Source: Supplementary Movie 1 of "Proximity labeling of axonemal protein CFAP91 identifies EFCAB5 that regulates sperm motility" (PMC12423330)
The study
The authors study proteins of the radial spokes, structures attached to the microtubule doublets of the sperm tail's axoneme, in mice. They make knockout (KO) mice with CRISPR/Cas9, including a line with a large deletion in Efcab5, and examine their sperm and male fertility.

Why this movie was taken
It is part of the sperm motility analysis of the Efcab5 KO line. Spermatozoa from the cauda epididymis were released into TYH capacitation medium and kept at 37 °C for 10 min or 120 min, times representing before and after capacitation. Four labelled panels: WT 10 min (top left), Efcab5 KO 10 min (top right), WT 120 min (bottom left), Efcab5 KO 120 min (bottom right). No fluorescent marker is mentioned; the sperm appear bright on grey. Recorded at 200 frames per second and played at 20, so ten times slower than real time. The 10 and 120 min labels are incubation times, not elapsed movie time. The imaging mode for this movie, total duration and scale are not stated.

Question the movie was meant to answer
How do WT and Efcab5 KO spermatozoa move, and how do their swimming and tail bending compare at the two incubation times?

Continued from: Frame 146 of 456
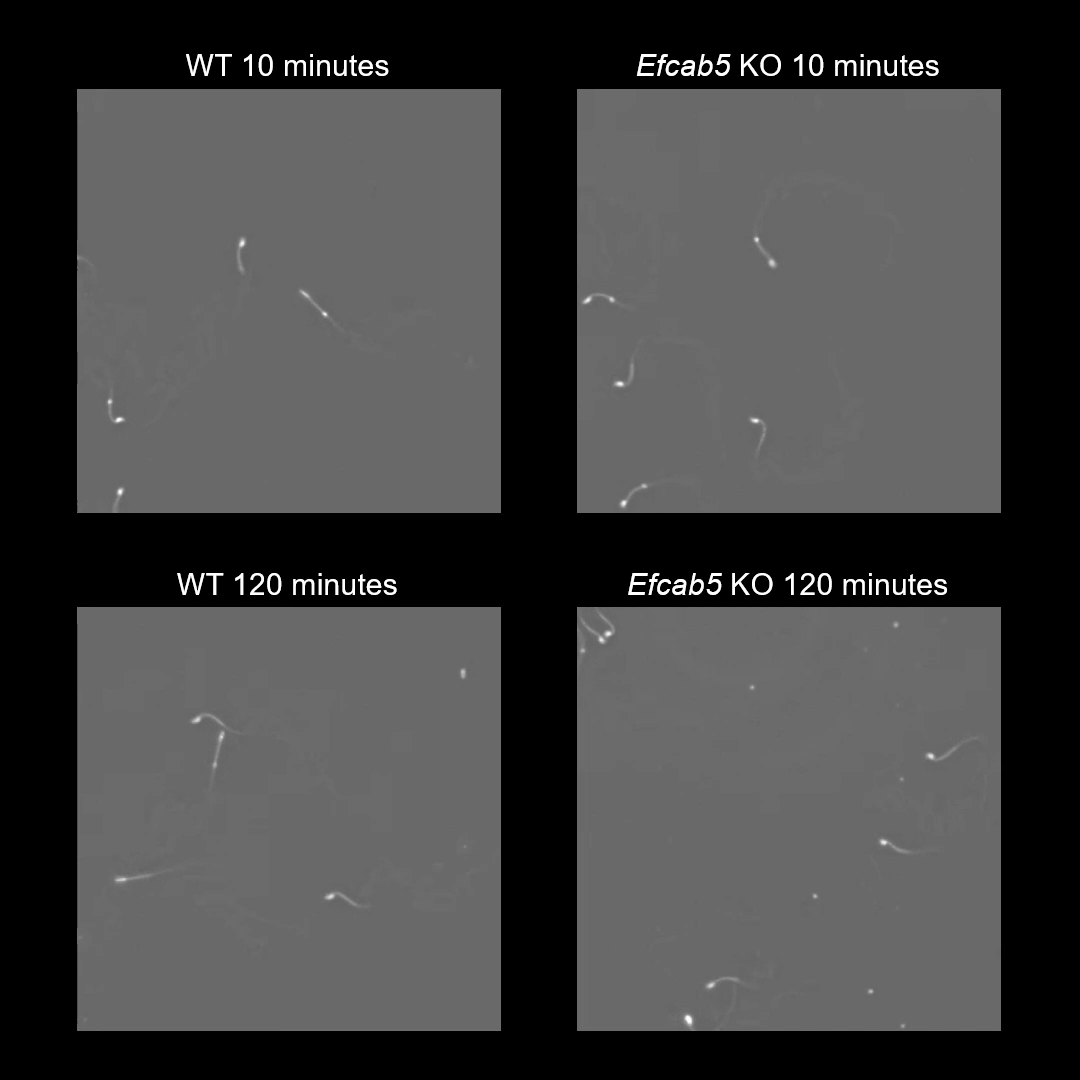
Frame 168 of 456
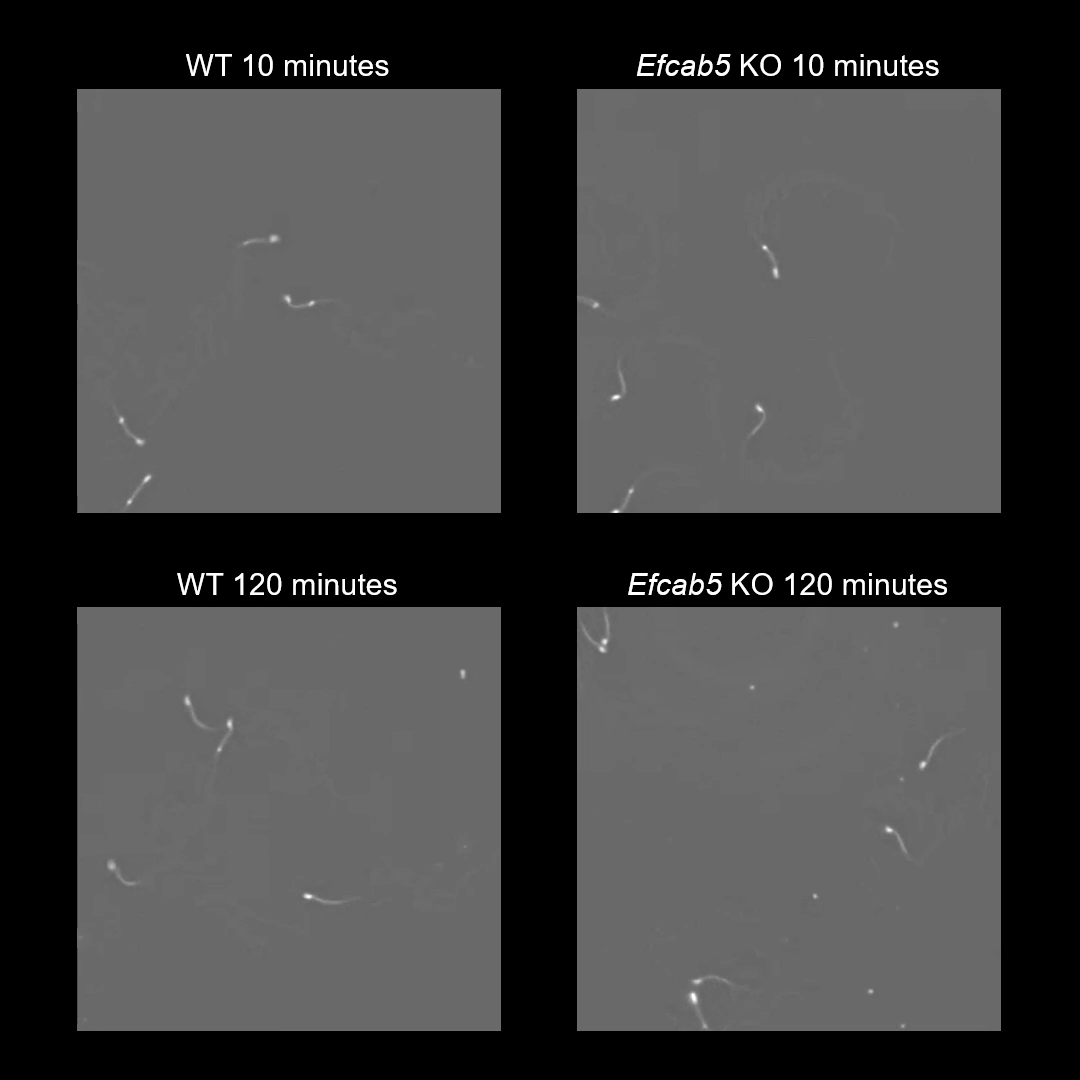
Over this 0.07 s, Efcab5 KO sperm at 10 minutes keep WT beat timing but gain less ground per beat. Two KO cells hook and straighten about every 40 ms (25 Hz), while the central WT cell cups in about 45 ms. The clear KO heads nevertheless advance only about 60–70% as far as the WT heads on average. Dynein switching thus appears intact while thrust is used less well, probably in part because every bend pushes the cell the same way and part of its motion becomes turning; a weaker distal wave is another possibility.

At 120 minutes, the lowest WT cell keeps a deep arch for about 70 ms, then releases it within about 20 ms, a long one-sided phase compatible with hyperactivation. The lower KO cell arches, reverses mildly and arches again in about 65–70 ms (15 Hz). A brighter KO cell swims in from the edge beside it and moves as far as a WT cell in this interval, so KO headway here is not uniformly poor.

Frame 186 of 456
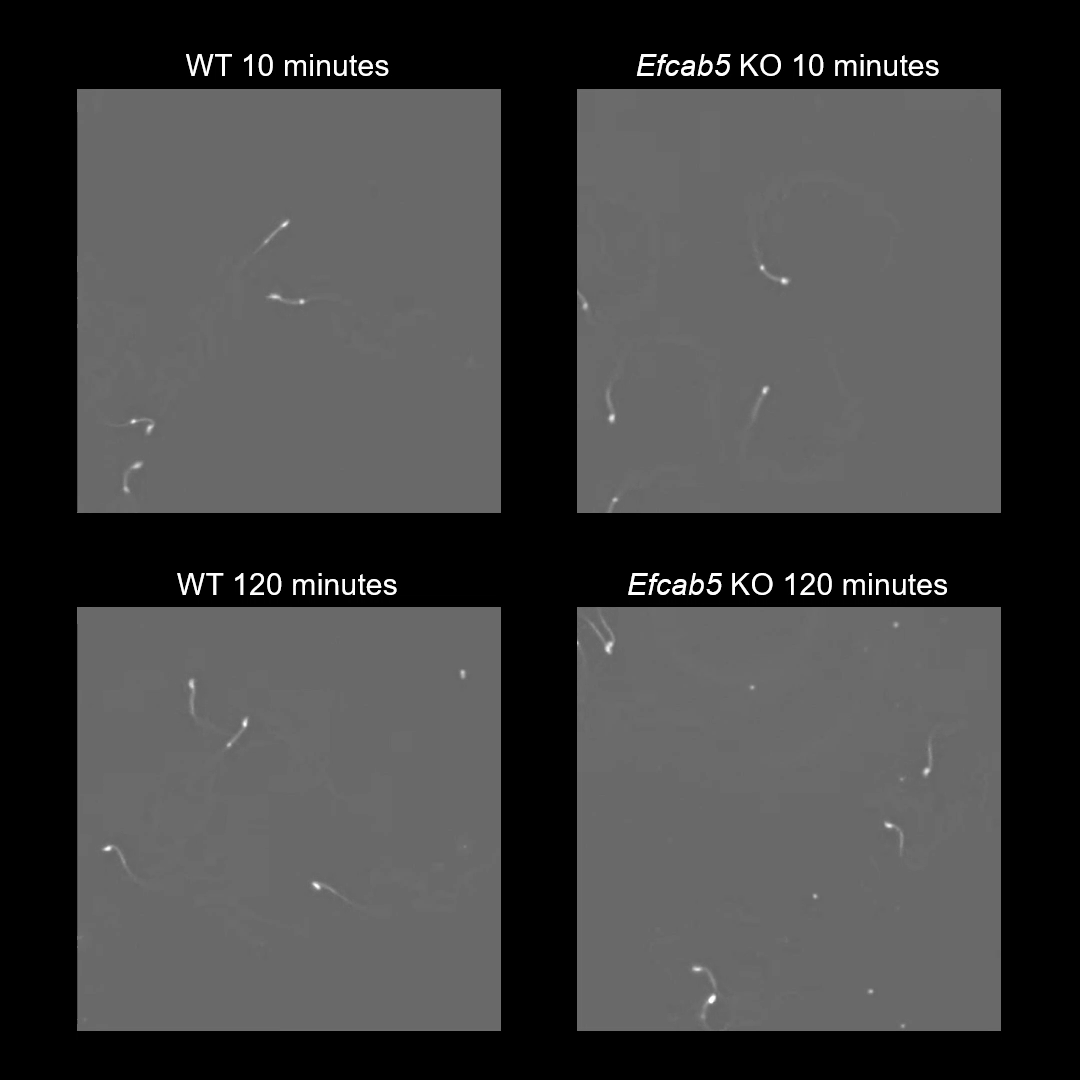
After 120 minutes, WT sperm switch bend side quickly and then dwell there. Over this 0.06 s, the two lower WT cells flip within about 20 ms, then keep the new side for at least 45 ms. This could mean that one set of dyneins stays dominant longer, but rolling offers another reading: in mouse sperm a one-sided bend appears on the other side once the cell turns over, with a nearly straight tail and bright head between [PMC4354980]. These WT heads do change brightness as the bends flip. The uppermost WT cell bends, straightens and returns in about 55–60 ms, so the dwell is not universal.

KO sperm do not flip this way. The edge-most one relaxes and deepens a bend without leaving its side, and its neighbour deepens a hook on its usual side. Their heads shift little and mostly along their circles.

At 10 minutes, KO cells repeat their bends in 36–50 ms and the central WT cell in about 43 ms. Beat timing still looks spared; all three clear KO heads advance less than the WT heads, though only slightly less than the slowest.

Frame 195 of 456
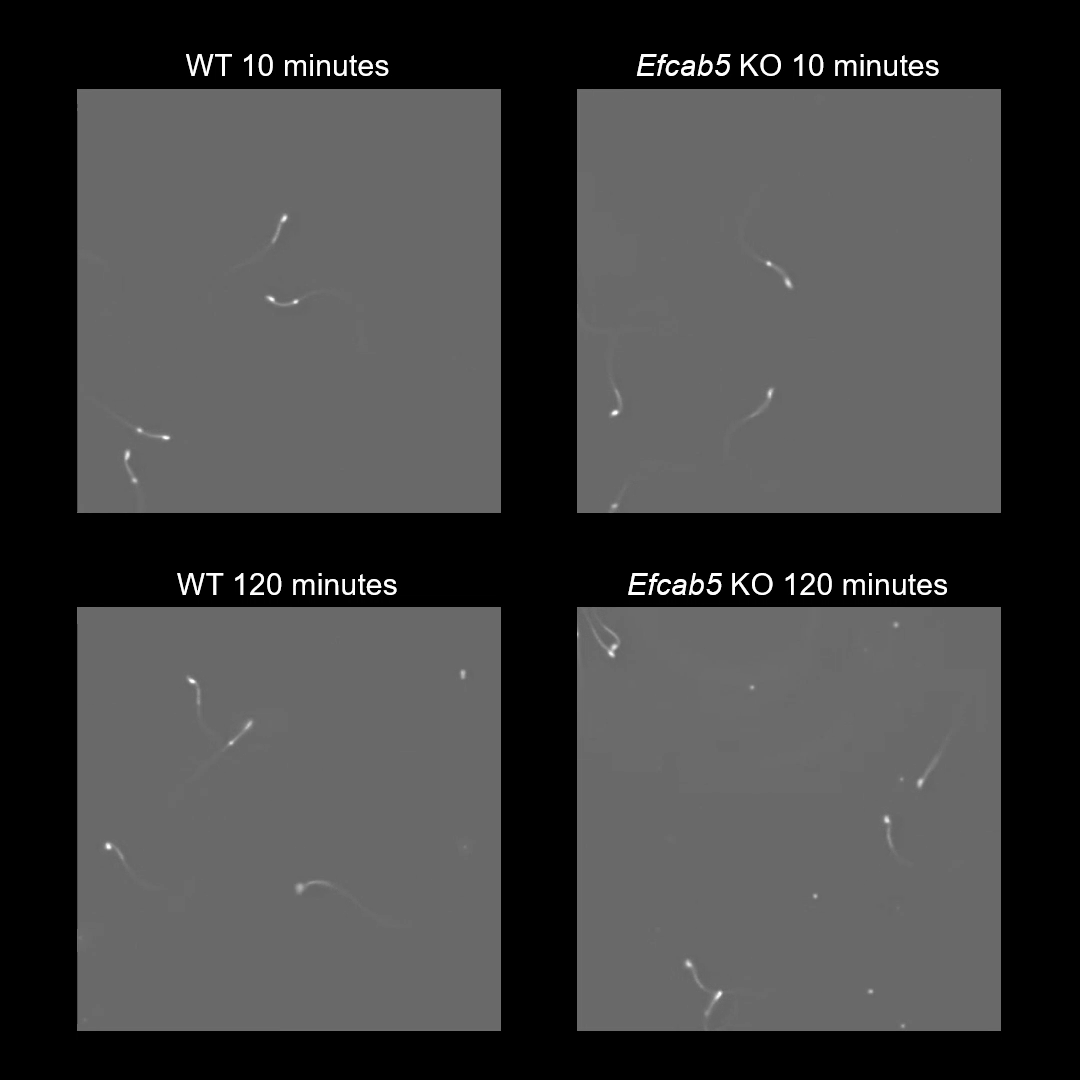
Efcab5 KO axonemes carry opposite bends along their length at the same time, as expected if bends formed near the head travel down the tail. The distal tails, too faint to follow earlier, are briefly visible because the image refreshed: at 10 minutes the upper KO cell's midpiece curves one way and its tail the other, much like the central WT cell. This argues against a KO tail that fails distally, although one clear shape does not measure propagation speed.

Over about 30 ms, that WT cell straightens and cups again, about 35 ms after its previous cup (near 27 Hz), so timing varies within one cell. The upper KO cell swings from a slight curve into its usual deep bend within about 15 ms, then starts to straighten.

At 120 minutes, the lowest WT cell begins to hook while the uppermost keeps its arch. The lower KO cell unbends in about 20 ms, and the brighter KO cell beside it brings its head against that cell's tail. Neither side-edge KO cell bends to its opposite side here, so the interval shows no KO reversal to set against the WT ones.

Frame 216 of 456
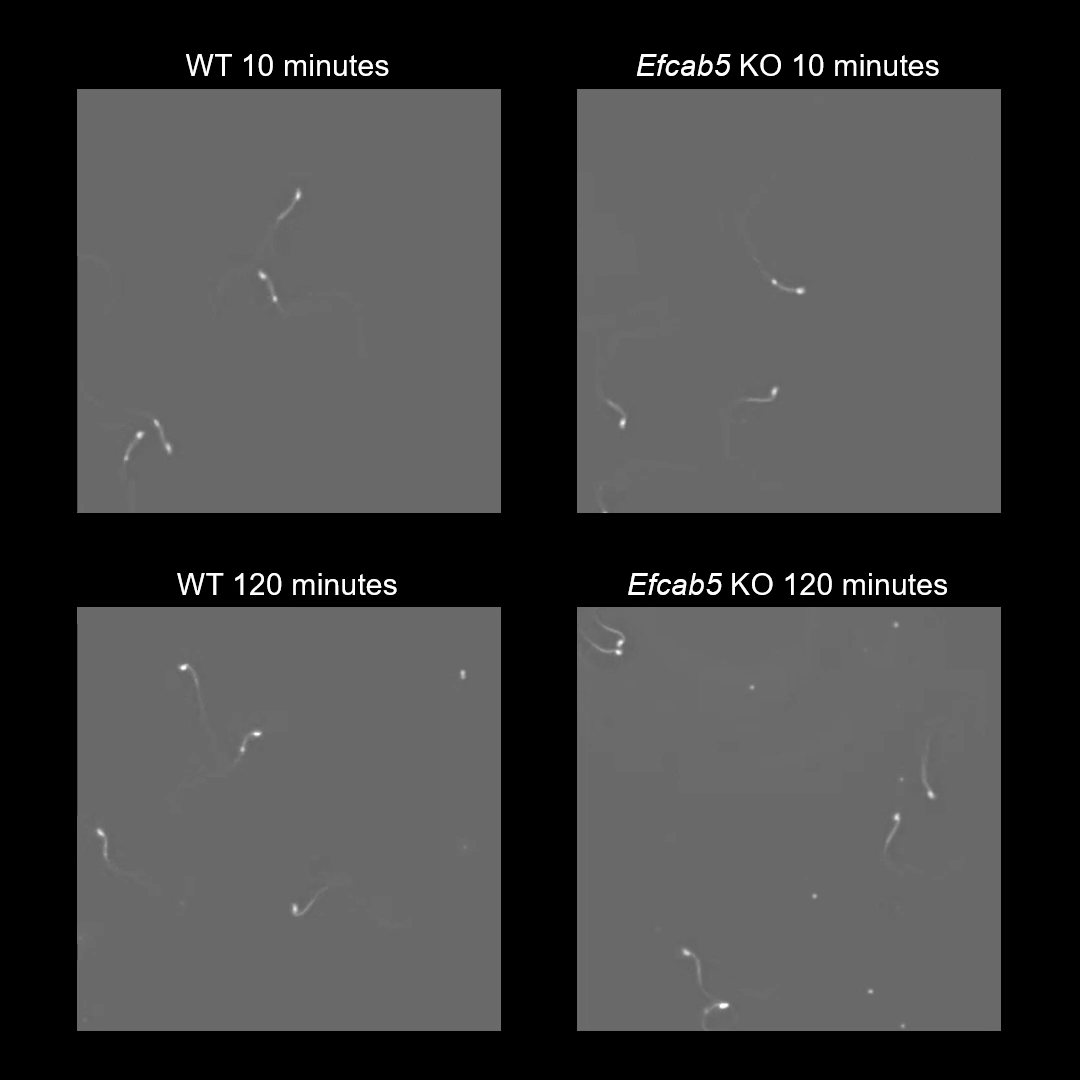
At 10 minutes, Efcab5 KO sperm again match WT beat timing while gaining less ground. Over about 0.07 s, the uppermost WT cell repeats in about 45 ms and the central one in about 60 ms, while the lower clear KO cell rehooks in 40 ms. That KO head moves less than half as far as either WT head, and the other KO heads advance just over half as far. All three KO cells continue round their circles, the upper one about 140° since the start, the lower about 205° in the opposite sense. Because each stroke bends to the same side, much of its effect goes into turning.

At 120 minutes, the lowest WT cell flips to a deep opposite hook within about 25 ms and keeps it for at least 35 ms. The edge-most KO cell swings only slightly past straight before rebending, and its neighbour stays on one side throughout. Head shifts overlap between genotypes here, so the shortfall in distance is less evident after incubation than the curvature of the KO paths: those two side-edge cells have gone about 240–270° round.

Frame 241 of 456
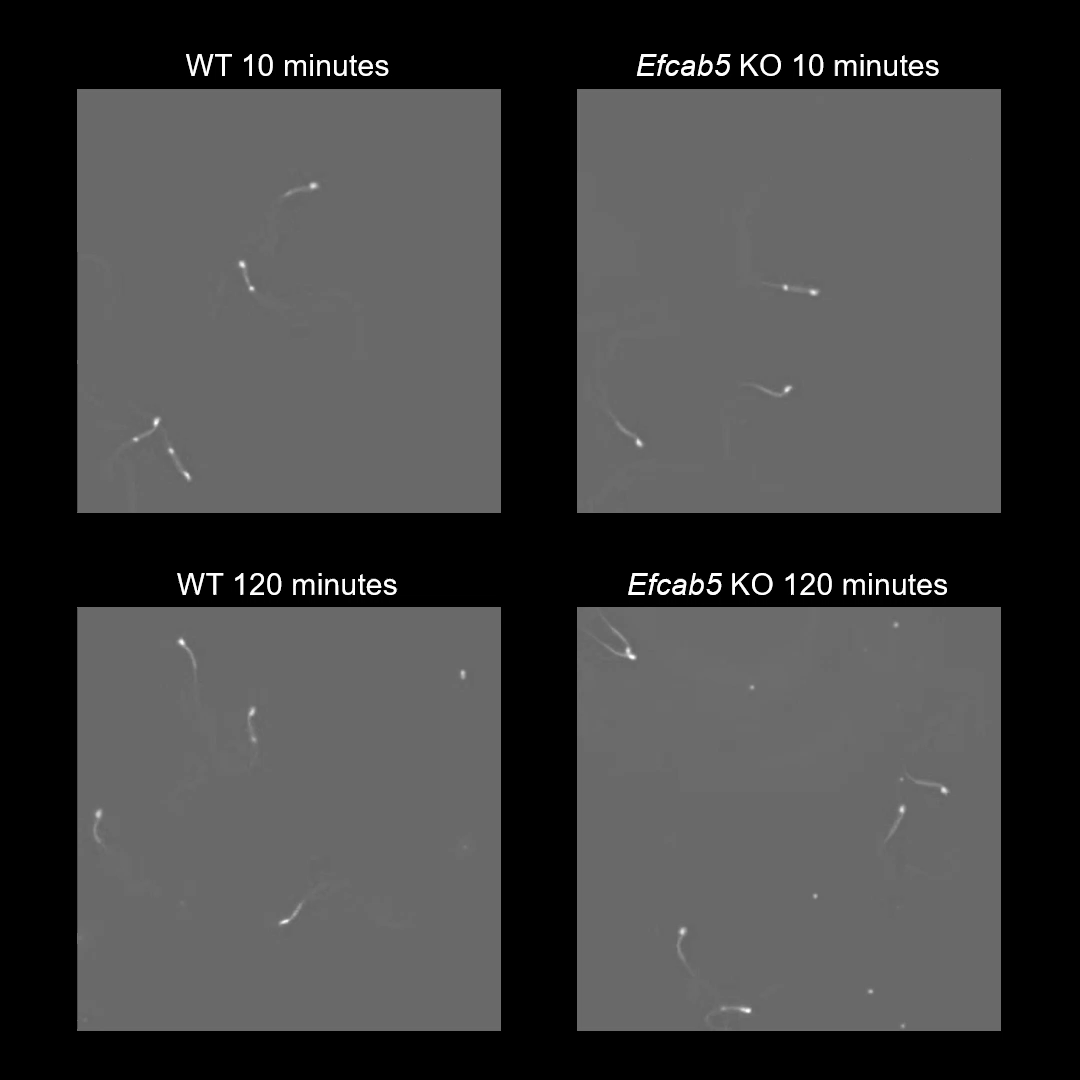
WT sperm at 120 minutes again divide their beat unevenly. Over this 0.08 s, one upper cell holds the same hook for about 60 ms, opens within about 15 ms and then bends to the same side again after only a slight opposite curve. This could be one dynein group relaxing and regaining dominance, or a beat that was not followed by a roll. Its uppermost neighbour swings over and back in about 60 ms (17 Hz), and the lowest cell releases its hook and rebends mildly on the same side.

At 10 minutes, KO cells rehook about every 35–43 ms (23–28 Hz) and WT cells repeat in about 33–45 ms, so switching rate still looks spared. One KO head moves as far as the central WT head, but two gain less than any WT cell.

At 120 minutes, the lower KO cell rebends and continues clockwise. The KO pair moves with its heads together, perhaps adhering, and swings at very roughly 17 Hz, like single KO swimmers. Its path also curves, from inward away from the edge to parallel with it.

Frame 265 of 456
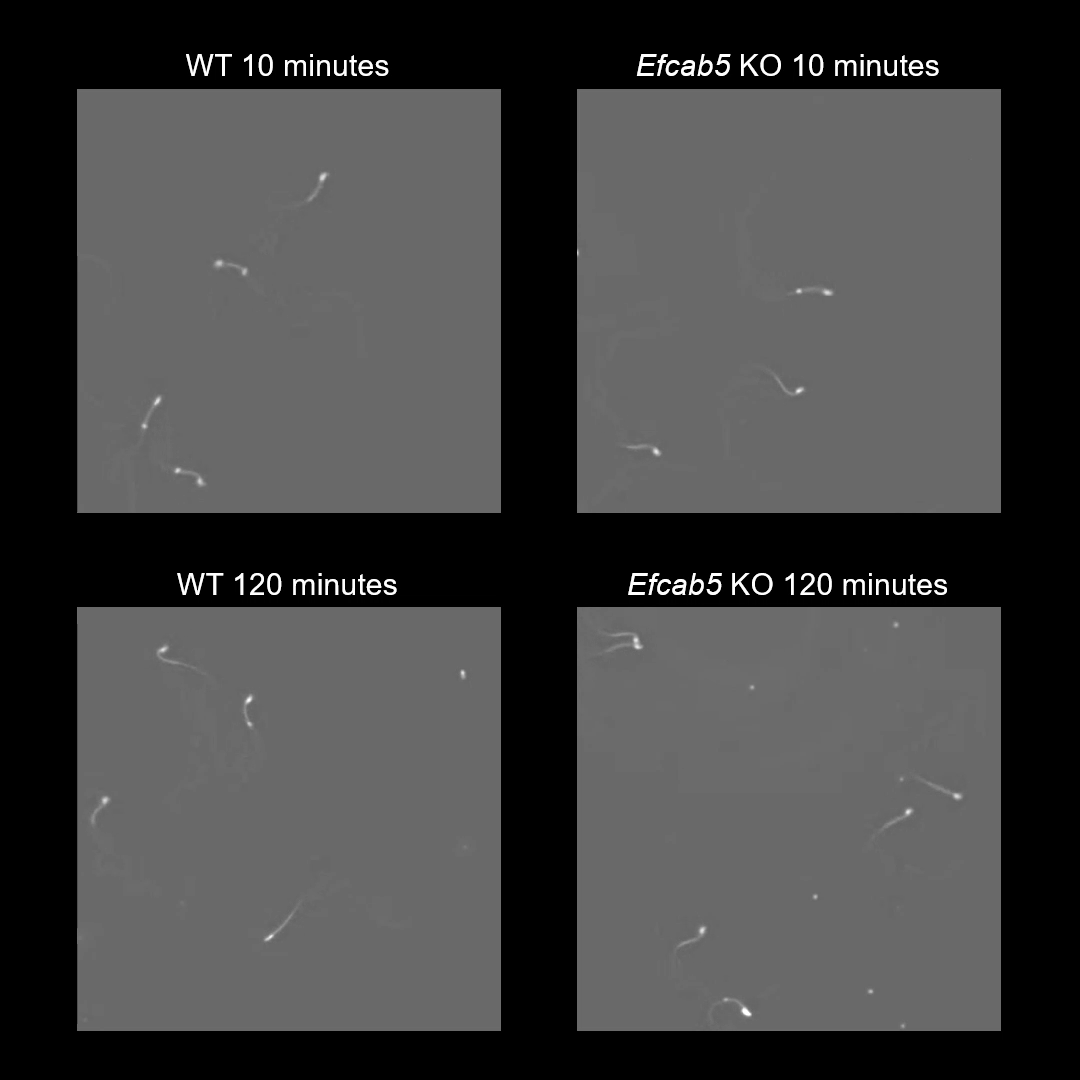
After 120 minutes, the uppermost WT sperm gives a clear uneven beat: it leaves its arch, flips to an opposite hook within about 20 ms and keeps that side for at least 55 ms. This fits hyperactivation, whether one dynein group stays dominant or the cell has rolled and shows the same bend from its other face. Its neighbour hooks, straightens and hooks again in roughly 80 ms, so sperm in the same sample still differ.

Among KO cells at 120 minutes, the brighter one that swam in comes to rest: its head stops advancing while its tail keeps beating, so it has probably become caught on the surface. The lower swimmer bends into an S-shape and keeps turning clockwise, and the edge-most cell, about 320° round, rebends in 45–70 ms.

At 10 minutes, KO cells rehook every 33–45 ms, and WT cells in about 33–75 ms. One KO head matches the better WT heads over this interval, the other two gain less. KO switching remains intact, and the persistent difference is that each KO cell turns steadily in one direction.

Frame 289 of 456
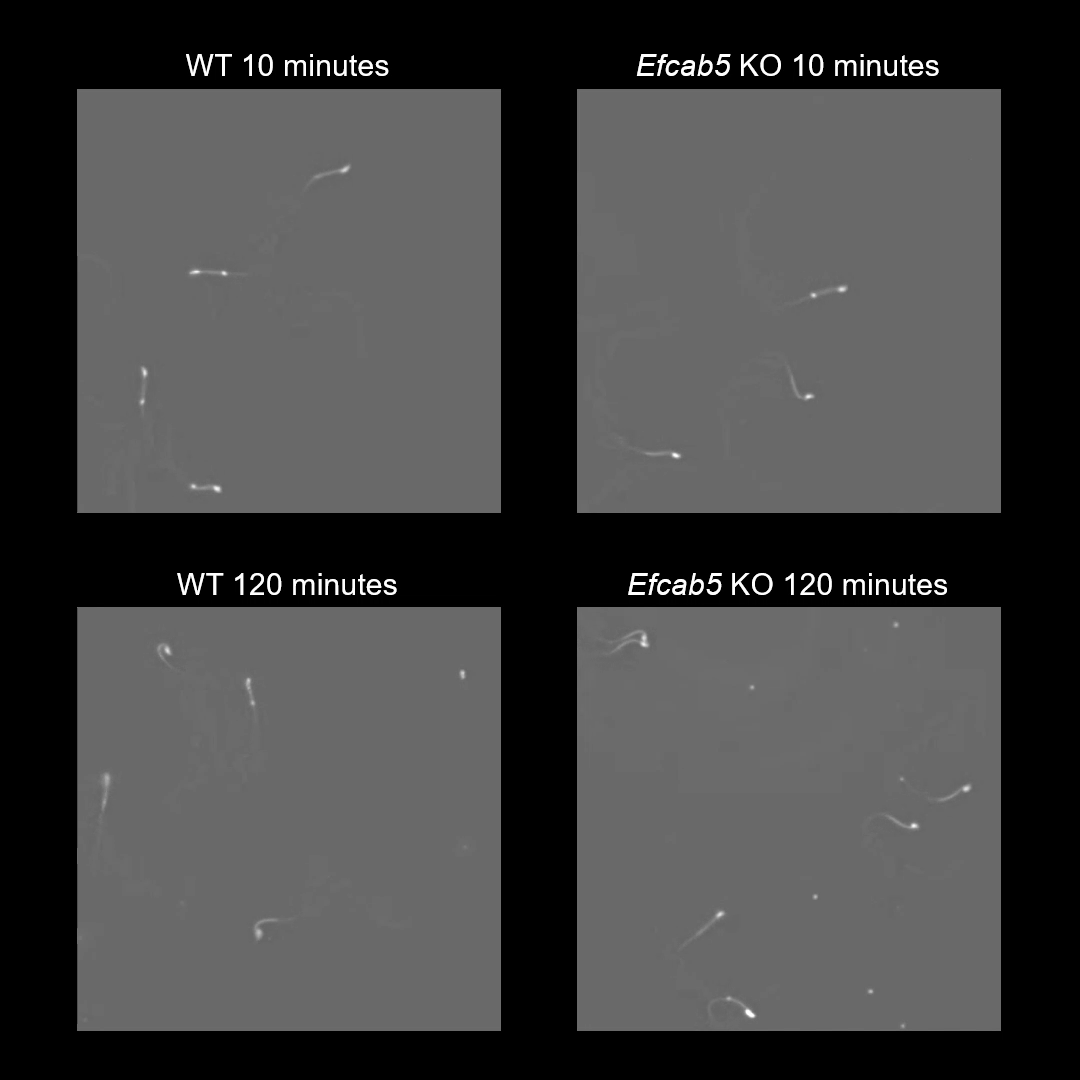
WT sperm at 120 minutes make a strong case for prolonged one-sided bending. The uppermost cell, already hooked, keeps the same side throughout this 0.08 s and curls tighter; added to its earlier dwell, that is about 0.14 s with one dynein group apparently dominant. Its head gains little ground and mainly pivots. The lowest WT cell builds a deep hook over about 50 ms and starts to release it at the end.

The edge-most KO cell at 120 minutes repeats its bend in about 55–70 ms (14–18 Hz), and by now it and the two other swimmers have each completed nearly a full circle in less than 1 s. No freely swimming KO cell shows so deep and long a hook. Its neighbour does stay on one side, but with a small bend that flexes on the same rhythm. The KO cell that came to rest barely moves its head yet keeps beating, so it is held rather than immotile.

At 10 minutes, two WT cells repeat in about 33–45 ms and the KO cells in about 33–50 ms. KO heads advance less than WT heads here.

